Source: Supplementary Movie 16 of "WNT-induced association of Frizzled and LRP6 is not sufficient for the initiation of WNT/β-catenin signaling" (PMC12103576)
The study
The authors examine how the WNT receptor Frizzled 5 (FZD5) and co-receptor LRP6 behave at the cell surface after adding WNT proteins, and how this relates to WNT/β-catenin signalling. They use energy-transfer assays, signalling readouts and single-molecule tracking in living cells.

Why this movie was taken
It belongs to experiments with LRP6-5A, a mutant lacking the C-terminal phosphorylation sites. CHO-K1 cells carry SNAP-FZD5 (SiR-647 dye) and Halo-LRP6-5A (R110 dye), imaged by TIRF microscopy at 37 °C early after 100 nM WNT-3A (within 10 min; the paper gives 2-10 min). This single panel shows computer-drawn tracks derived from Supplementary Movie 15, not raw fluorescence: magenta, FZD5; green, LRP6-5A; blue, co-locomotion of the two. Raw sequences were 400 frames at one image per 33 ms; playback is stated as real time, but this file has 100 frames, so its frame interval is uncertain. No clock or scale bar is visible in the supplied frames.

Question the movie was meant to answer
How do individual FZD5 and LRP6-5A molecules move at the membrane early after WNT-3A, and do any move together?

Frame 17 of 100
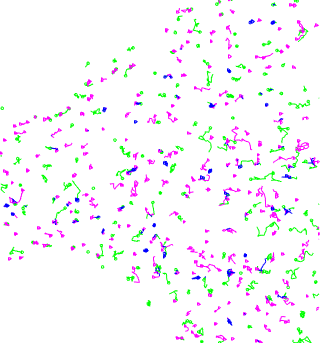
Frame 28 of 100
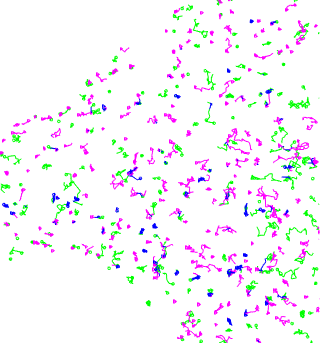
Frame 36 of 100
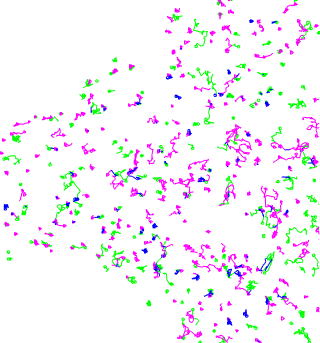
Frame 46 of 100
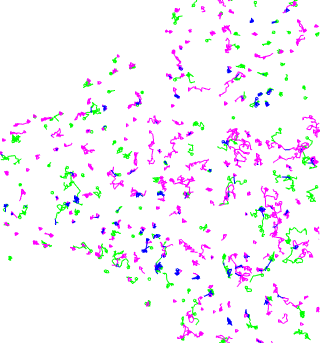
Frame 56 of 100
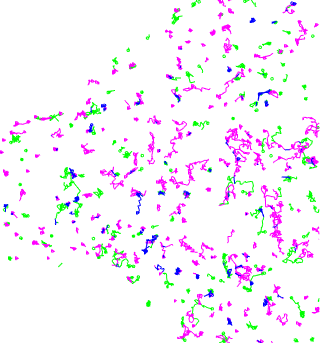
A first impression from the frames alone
Pairing recurs at fixed hot spots, including renewed sharing after a partner leaves. Seen: compact shared patches stay in nearly the same places for tens of frames, while partners leave, are scored alone and are shared again. Left of centre, an FZD5 leaves a patch from about frame 49, and the LRP6-5A there is scored alone and then shared again within a few frames near frame 63. Inference: some pairing is set by a place, such as a clathrin structure, scaffold or actin corral, that retains one receptor and repeatedly captures the other. Lifetime would then report dwell time at the site as well as WNT-bridge strength. Old shared ink and stuck dye explain some persistent spots, so each needs the raw signal.

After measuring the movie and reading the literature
Repeated receptor pairing: mostly no partner loss
In one WNT-3A-treated cell, Frizzled 5 and LRP6-5A pair again and again at the same spots, but in about 51 of 70 testable gaps both dyes stayed at least half as bright, so most of those repeats look like two parked receptors dropping out of the tracking rather than a partner leaving and being recaptured.

First, what could not be tested: no clathrin, Dishevelled or actin channel exists here, no blinking control was available, and there is one cell per condition. The cause of the recurrent spots is therefore open.

What is seen: registered to its raw movie, the track drawing shows spots where pairing truly recurs. In movie 15, 174 of 274 pairing episodes (64%) are followed by another within about 0.2 um, against 36+/-7% when one channel is shifted locally. The late WNT-3A cell gives 70% (null 53+/-6%), the untreated cell 35% (null 22+/-7%) and the beta2-adrenergic control 19% (null 17+/-6%). Some persistence in the drawing is old ink.

Does a partner leave and get recaptured? Of the 174, 112 are the same two tracks scored again. Seventy recurrences had a gap clean and long enough to measure light: in about 51 the weaker dye kept more than half its brightness (median 69%), while spots that end for good fall to 20% (FZD5) or 8% (LRP6-5A). So most tested gaps are not losses. The other 104 recurrences were not tested this way.

Three measurements go the other way. In the 26 gaps where LRP6-5A is kept but FZD5 has a new track, the median light is 0.49, at the edge of the true-loss range. Partner change is slightly above chance (0.226 vs 0.156+/-0.046). And dimmed spots refill in place more often than chance: 32 vs 9.6 in movie 15, 63 vs 12 in movie 17, about 2.4-fold in the two controls. In-place refilling fits blinking, but its larger excess in WNT-3A cells is not explained by one blinking rate; more spots holding several receptors could account for it, untested.

Receptors were not seen walking in: 3 against 2.4 expected among 160 dimmed spots, and 0 of 17 where the other receptor remained. That number is small and fast entrants could be missed. One left knot (raw 56,162) does show FZD5 leaving after about frame 49 and partly returning late, with LRP6-5A bright throughout; the return claimed at frame 63 is not borne out.

My reading: in this cell the two receptors sit confined together, and most testable repeats are tracking drop-outs. The paper already reports confinement and co-confinement; it does not plot recurrence by place in what I read. Since its rule ends a colocalisation at the first missing frame, drop-outs could shorten scored lifetimes, though its linking and deconvolution may limit this; I could not test its own tracks. Place-set confinement at clathrin is known for EGFR and related for the PTH receptor.

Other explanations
(1) A place that recaptures free partners (clathrin, scaffold, corral): about 12% for a measurable share. For: recurrence; larger in-place return in the WNT-3A cells; raw (56,162). Against: with the other receptor still present, 0 of 17 (movie 15) and 1 of 33 (movie 17, 0.3 expected) dimmed spots were refilled by a walk-in. The test is weak: 17 cases, and a fast entrant broken by my 2.5 px linking limit, or one delivered from inside, is scored as in place. The decisive test, clathrin, Dishevelled or actin images, cannot be run here.
(2) Blinking or partial bleaching in spots holding several receptors: plausible for the in-place returns; no blinking control (fixed cells, stepwise fits) was available or run.
(3) Old ink: adds apparent persistence but cannot explain raw recurrence.
(4) Density alone: against, 274 vs 64+/-11 episodes. This null does not match for confinement of pairs, so it shows co-placement, not capture.
(5) Stuck dye or folded cell margins: bright white spots lie along margins; not removed apart from one corner; not excluded.
(6) Channel bleed-through: frame-difference correlation 0.002 argues against it for fluctuating signal; static bleed-through was not tested.

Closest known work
Nearest: PMC12103576 (source, opened in passages): same cells; co-confinement and clusters; left over is only the place-recurrence count and the gap-light test.
PMC4648588 (opened in passages): EGFR switches between free, confined and immobile; immobile receptors gather at clathrin, which was imaged. Same kind of place-set confinement; one receptor, not WNT.
PMC11615292 (opened in passages): PTH receptor, ligand and arrestin by dual-colour single-molecule imaging; confinement after ligand, related to clathrin spots. Not WNT.
PMC12095580, PMC4163645 (search openings only, not opened): AP2 in Wnt signalosome assembly; dynamic Lrp6 signalosomes in zebrafish.

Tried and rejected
The first cross-channel counts showed a 3-8x excess even for beta2AR; much of it was scale-bar text present in both channels, masked from a check on. First registration (scale 1.8) was weak and was refined to 1.741. Density alone rejected. Walk-in test found no excess; it does score walk-ins in beta2AR and basal cells (8 each vs 6.8-7.1 and 5.5-5.6 expected), so it can detect them, but power for the key class is low. My detector and linker are simpler than u-track and use 8-bit exported frames; broken tracks inflate partner change.

